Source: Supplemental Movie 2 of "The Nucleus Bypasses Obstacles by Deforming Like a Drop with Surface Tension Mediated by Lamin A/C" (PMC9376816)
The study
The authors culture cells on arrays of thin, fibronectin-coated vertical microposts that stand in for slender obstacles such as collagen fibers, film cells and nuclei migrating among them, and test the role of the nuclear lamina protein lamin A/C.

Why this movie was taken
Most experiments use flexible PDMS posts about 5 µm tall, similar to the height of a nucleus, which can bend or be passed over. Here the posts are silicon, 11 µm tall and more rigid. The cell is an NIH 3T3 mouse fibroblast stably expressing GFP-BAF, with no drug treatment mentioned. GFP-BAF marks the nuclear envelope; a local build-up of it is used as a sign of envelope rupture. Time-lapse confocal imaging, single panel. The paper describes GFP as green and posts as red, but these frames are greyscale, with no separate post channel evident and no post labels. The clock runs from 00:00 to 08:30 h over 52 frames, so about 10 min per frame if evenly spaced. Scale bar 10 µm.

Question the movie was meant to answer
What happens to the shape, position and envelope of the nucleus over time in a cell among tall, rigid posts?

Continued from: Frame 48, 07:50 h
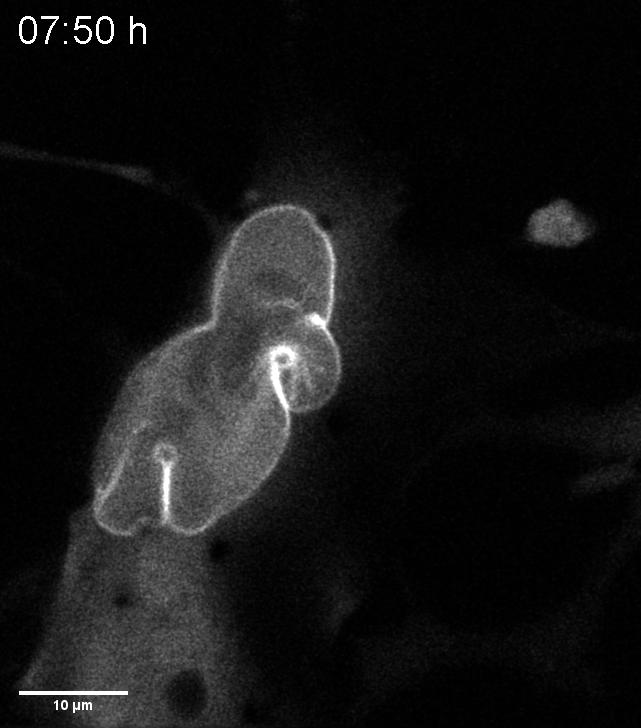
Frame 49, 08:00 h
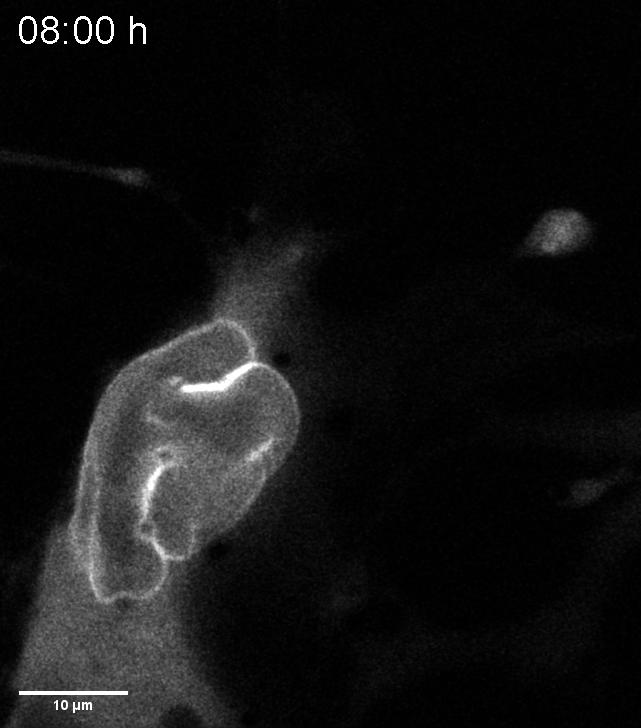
The nucleus slips off the post that held its trailing side and lurches forward, its largest single step since 03:30. That post is now a dark spot in the same place, just outside the envelope. The rear rim moves in by about 10 µm while the front advances about 6 µm, so the nucleus shortens. The cytoplasm behind narrows to a tapering tail, consistent with rear contraction overcoming the post's hold, with forward pull possibly helping.

The leading half is still snagged. Its cleft remains pinned at the same post and now also encloses the spot that notched the front, which strengthens the reading of both as posts. Contents have probably poured past them on the left, where the lobe has already reached the next stationary spot.

An intense GFP-BAF line about 7–8 µm long runs inward from beside the freed post. Its shape suggests the collapsed walls of the old wrapping, although BAF at a break cannot be excluded. Shorter folds along both flanks suggest slack envelope after recoil.

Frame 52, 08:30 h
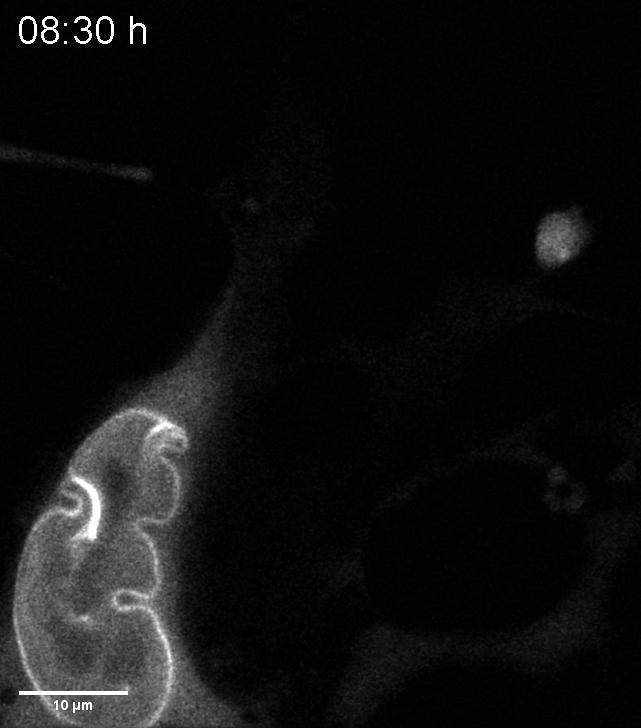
The nucleus pulls its trailing bulk around the anchoring post and down the row of posts, creeping until 08:20 and then stepping forward. The right-hand lobe draws in by about 2 µm per frame, then 6 µm by 08:30, when the post's loop and cleft open into a corner of crumpled envelope. The front gains about 6 µm by 08:20, then leaves the field, so contents have probably flowed forward. Cytoplasm behind narrows to a thin tail, consistent with rear contraction, though forward pull may help.

The nucleus ends elongated and scalloped. Its outline in this plane is smaller, about 310 µm² at 08:20 against 390 µm² at 07:50, probably because it thickens in the narrowing cell, although leakage cannot be excluded. Three right-hand indentations match fixed post positions; a left-flank notch that holds roughly still from 08:10 is probably another post.

The bright GFP-BAF line turns with the rear lobe and probably reappears as the curved fold beside that left notch. Its persistence favours stacked envelope, but BAF at a break cannot be excluded. No new clear rupture appears: even among tall posts, this nucleus keeps deforming and passing rather than staying trapped.

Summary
The nucleus moves as a soft, drop-like body: cytoskeletal force probably drives its contents into gaps between fixed posts, while the lamina-supported envelope folds around each post and later unwraps. It starts deeply lobed (00:00), pulls off a rear post (00:50–01:00) and pushes a lobe through a neck of about 7 µm (01:30). As the cell repolarises, the nucleus turns sideways and drains into another lobe (01:40–02:40), slips off two posts (03:20, 03:30), then recoils and spreads, its outline growing by about a third (03:10–03:40). It next pivots around a new post (to 04:50).

The cell then extends a new front, and the nucleus reverses through the posts it had already passed. It hooks around two (05:40), slips off them at 07:10 and 07:20 and off a third at 07:50, and lurches onward as the rear retracts (08:00), ending elongated and scalloped (08:30). Deformation builds slowly and releases in steps, several coinciding with rear retraction. This fits actomyosin contraction, perhaps with forward pull.

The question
The movie answers clearly for shape and position, only partly for the envelope. Tall posts indent the nucleus into lobes joined around double-walled clefts (00:00, 02:40, 05:40, 07:20), but it repeatedly passes them. Between clefts the envelope is smoothly rounded: two large lobes (01:30, 04:00) follow circles of 6 and 9 µm radius to within about 0.25 µm over half their outline. In other work, this drop-like behaviour is attributed to tension in a lamina with excess area around a pressurised interior, and lamin A/C-null nuclei entangle on posts [PMC10308086]; the companion movie of null nuclei shows some drawn into long strands, which never happens here. The nucleus is held temporarily, changes route, and travels about 45 µm from 05:40 to 08:30. It wraps and releases the same posts on its way out and back.

The envelope mostly looks continuous. Intense GFP-BAF marks appear where envelope has just left a post (01:00, 03:20, 07:20, 08:00), which fits collapsed wrapping as well as rupture. The large 03:30 patch is the strongest rupture candidate; like the 01:00 focus it fades within about 30 minutes. The outline in this plane shrinks late (about 450 µm² at 07:00, 310 µm² at 08:20), from thickening or leakage. Posts are inferred from fixed positions, and one plane of one cell cannot exclude breaks elsewhere.

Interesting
1. The nucleus advances by stick and slip. Its centre usually moves 1–2 µm per frame, but about 11 µm at 03:30 and 9 µm at 08:00, with smaller steps near 01:00 and 07:10, all coinciding with rear retraction. Strain may be stored until contraction exceeds the posts' hold. I am fairly sure of the pattern, less of the cause. Test: image myosin activity at shorter intervals, and locally inhibit or activate contraction.

2. GFP-BAF flares accompany sudden release, while long, sharply bent clefts persist for hours without a clear break. Rapid strain may threaten the envelope more than steady curvature, or release may simply crumple it. Confidence is low: few events, sampled every 10 minutes. Test: fast imaging with an NLS reporter and a membrane marker, which would separate rupture from folding.

3. Lobes enter several gaps and some later drain (03:40–04:50), while the nucleus eventually follows the new cell front back among the same posts. Polarity may select the winning lobe. Confidence is moderate. Test: steer protrusion with photoactivatable Rac, with or without LINC-complex disruption, and track lobe volumes in 3D.

